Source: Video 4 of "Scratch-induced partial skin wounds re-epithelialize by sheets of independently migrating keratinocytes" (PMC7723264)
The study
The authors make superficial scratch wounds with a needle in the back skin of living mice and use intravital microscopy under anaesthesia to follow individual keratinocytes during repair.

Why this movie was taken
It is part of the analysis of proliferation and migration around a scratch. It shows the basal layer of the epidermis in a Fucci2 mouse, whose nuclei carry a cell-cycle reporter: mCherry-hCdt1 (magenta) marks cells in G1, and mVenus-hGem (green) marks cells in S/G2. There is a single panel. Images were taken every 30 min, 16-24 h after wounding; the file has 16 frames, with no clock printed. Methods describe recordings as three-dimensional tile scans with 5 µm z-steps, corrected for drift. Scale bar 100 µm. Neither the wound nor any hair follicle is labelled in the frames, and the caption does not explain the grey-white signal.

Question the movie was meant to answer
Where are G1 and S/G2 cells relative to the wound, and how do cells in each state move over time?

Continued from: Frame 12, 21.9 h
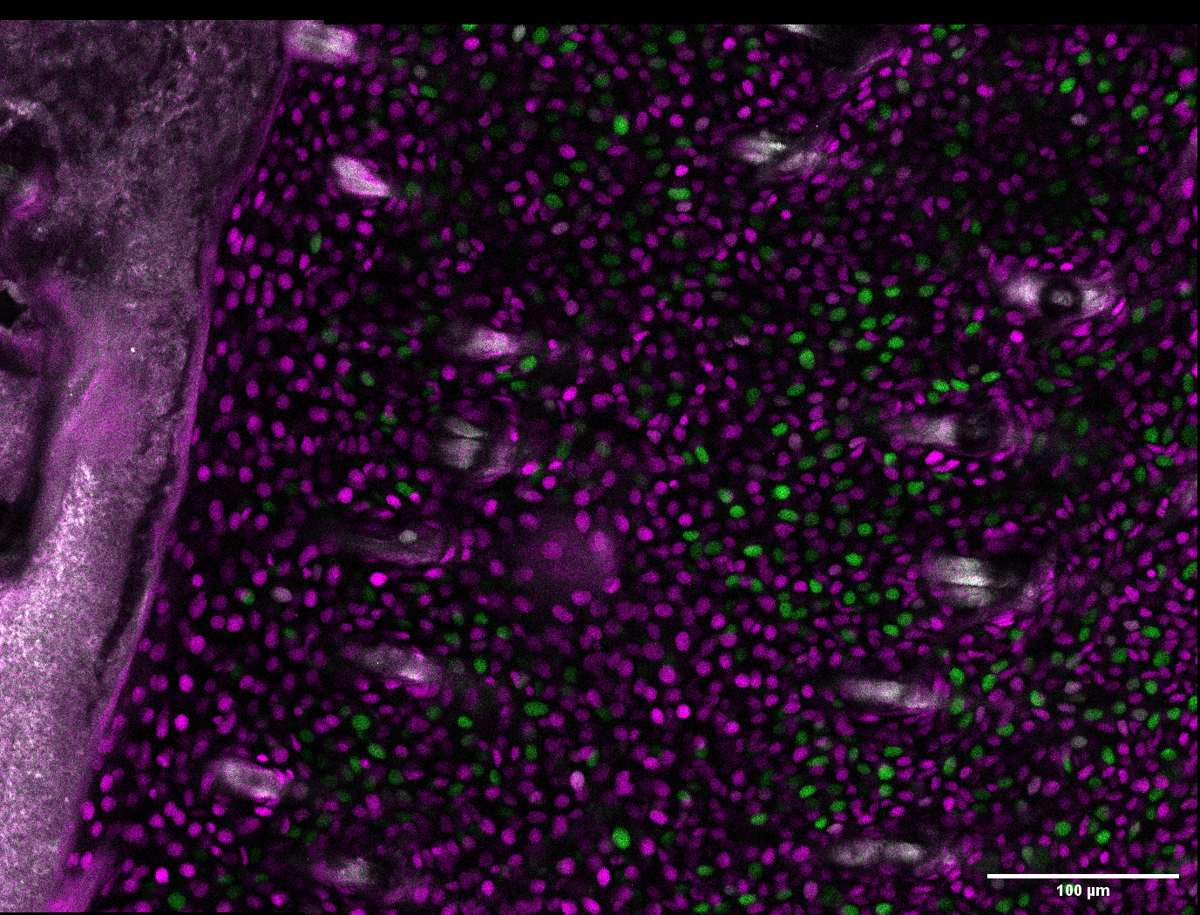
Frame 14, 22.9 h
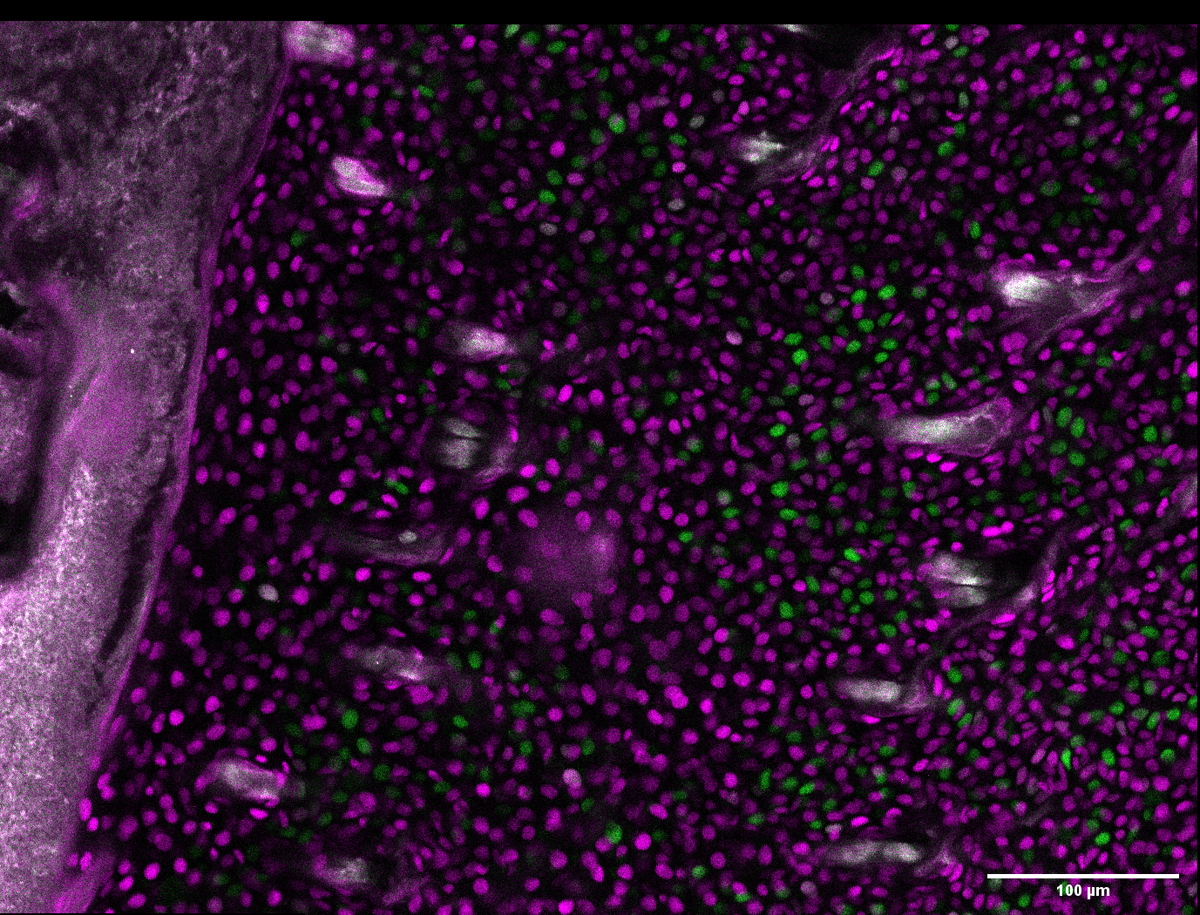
Keratinocytes keep flowing toward the wound with the same depth gradient. About 60 µm behind the border, the double-positive nucleus advances roughly 7 µm, and an hGem nucleus about 120 µm back moves about 6–7 µm. At 200–275 µm, the faster hGem cells cover about 5 µm and others 2–3 µm, and some beyond 300 µm move only 1–3 µm. S/G2 cells are again both fast and slow, so distance from the wound remains the better predictor. The front rows stay hCdt1-positive and the border does not advance.

The double-positive cell has brightened further in hGem and now carries about five times its 18.1 h level. A signal that builds up in a nucleus that began with hCdt1 alone fits slow entry into S phase better than a fixed autofluorescence. Two to four hours is also about what other nuclei in this sheet take to exchange reporters. Several farther back that were hCdt1-positive at the start are now clearly hGem-positive, so they have entered S phase while moving.

Division probably continues as well: at 22.4 h, hGem nuclei about 215, 290 and 430 µm back turn broad and dim, and all three signals have gone by 22.9 h.

Brighter hCdt1 and dimmer hGem in the distant tissue should not be read as cell-cycle exit. Follicle openings and skin furrows come into view there from 22.4 h, so the plane is probably now more superficial, where non-cycling suprabasal cells lie.

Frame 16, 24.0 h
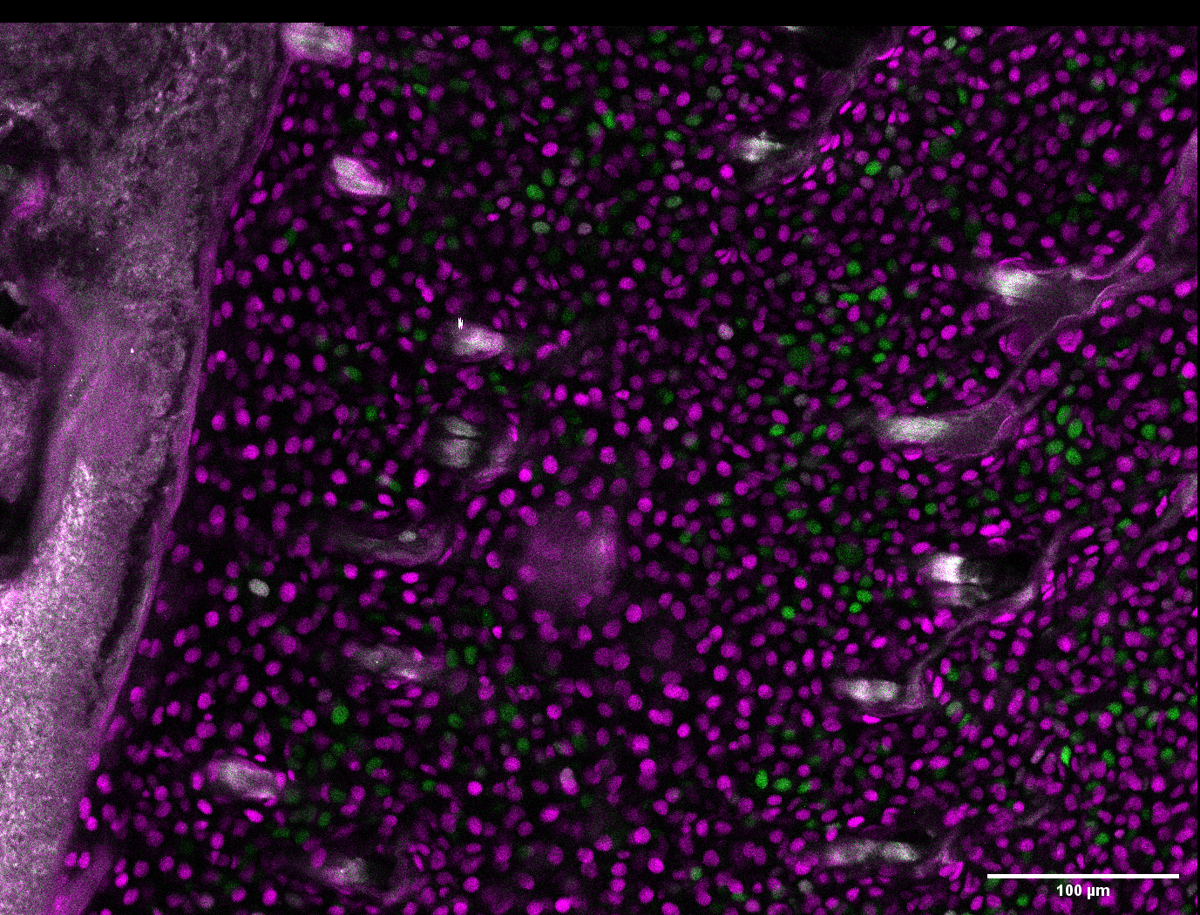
Three S/G2 keratinocytes probably enter mitosis almost together, about 305–355 µm behind the border. Each keeps a compact hGem nucleus through 23.5 h, then shows a broad, dim, round signal at 24.0 h, as expected if the envelope breaks down and hGem fills a rounding cell. Another about 370 µm back did so at 23.5 h and has gone. Neighbouring nuclei stay compact, so defocus alone is unlikely. Daughters cannot be seen, as the movie ends here.

The sheet still flows woundward past fixed hair shafts, but more slowly. An hGem nucleus about 115 µm back advances roughly 5 µm and another near 155 µm about 6–7 µm, while an hGem cluster near 450 µm moves only about 1 µm. Typical hCdt1 nuclei 50–150 µm back now make about 3 µm/h, down from 4–5 at 17.6–22.4 h. Why is not reported here; cells reaching a covered front, or a cooling or deeply anaesthetised animal, are guesses.

The double-positive cell moves 5–6 µm, and its hGem is now about six times its 18.1 h level with hCdt1 down by roughly a third. It is probably a keratinocyte slowly entering S phase about 50 µm behind the border.

The front rows remain hCdt1-positive and the border nearly fixed. Wider furrows and follicle openings suggest a more superficial plane, so fewer hGem nuclei need not mean less proliferation.

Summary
Basal keratinocytes both renew the epidermis and supply cells to cover a wound. From 16 to 24 h after the scratch, this sheet did both. The front rows carried hCdt1 (G1 or resting) throughout, while hGem nuclei (S/G2) lay mostly farther back, with some about 50–130 µm from the border. Cells flowed woundward past fixed hair shafts. Speed peaked behind the front: typical hCdt1 nuclei moved 1–2 µm/h in the first 25 µm, 4–5 (locally up to 8 early on) at 50–150 µm, 2–4 at 200–300 µm and under 1 beyond 400 µm, with some individuals reaching 10–12. The flow slowed to about 3 µm/h at 50–150 µm by 22.4–24 h. The gradient at depth suggests a stretching sheet, though neither crawling nor pulling was measured. Cells also cycled as they moved. About 50 tracked nuclei exchanged hCdt1 for hGem over two to four hours, at depths from about 50 to 500 µm. At least 20 probable mitotic entries, seen as compact hGem nuclei turning broad and dim and then vanishing, appeared from 17.6 h to the end, about 170–430 µm back; daughters were never resolved. The visible border advanced by no more than a few micrometres, so it may be the crust's edge. Changes of plane contribute to the swings in hGem number at 17.1, 17.6, 20.8 and 22.4–24.0 h.

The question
The movie answers most of it. hCdt1 cells occupy the front rows and extend through the whole sheet, whereas hGem cells are mixed among them farther back. Both states move toward the wound, and distance sets the speed: compared with neighbouring hCdt1 cells, hGem cells differ by less than about 0.3 µm/h in median beyond 250 µm and about 0.6 at 150–250 µm. Nearer the front too few hGem cells could be followed to settle it. S/G2 therefore neither prevents nor clearly slows migration. hGem nuclei at 50–200 µm rose from about 30 at 17.6 h to about 53 at 20.8 and 21.9 h. Inflow and observed S-phase entry both add to this, though focus makes the size of the rise uncertain. In mouse tail wounds, cells within 500 µm of the front did not incorporate BrdU from day 2 to day 7 (PMC5339881); here, S-phase entry occurs much closer.

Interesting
First, hGem cells advance and G1/S switching occurs within 100 µm of the border, yet the front rows stay hCdt1-positive. Cells reaching the front may be held in G1, or S-phase cells may leave the plane or divide before arriving, or eight hours may be too short for the zones to mix. The pattern is secure, the cause is not. Tracking lineages for 48 h, with EdU given at set times, would separate these.

Second, nuclei approach a nearly fixed border faster than the front row moves, but nuclear density in the first 50 µm does not rise. Sustained in-plane crowding is therefore unlikely, and cells must leave the imaged plane, downward or upward. I favour passage beneath the crust, with moderate confidence; in a companion movie of membrane-labelled skin, basal cells fill the gap between about 20 and 30 h. A membrane reporter imaged in depth here would show it.

Third, a nucleus about 130 µm back at 18.1 h carries almost only hCdt1, gains hGem about sixfold by 24.0 h, and travels some 45 µm to within about 50 µm of the border. It is probably a keratinocyte entering S phase on the move with slow hCdt1 clearance; steady accumulation argues against autofluorescence. Confidence is moderate. A PCNA reporter for S phase would test it.

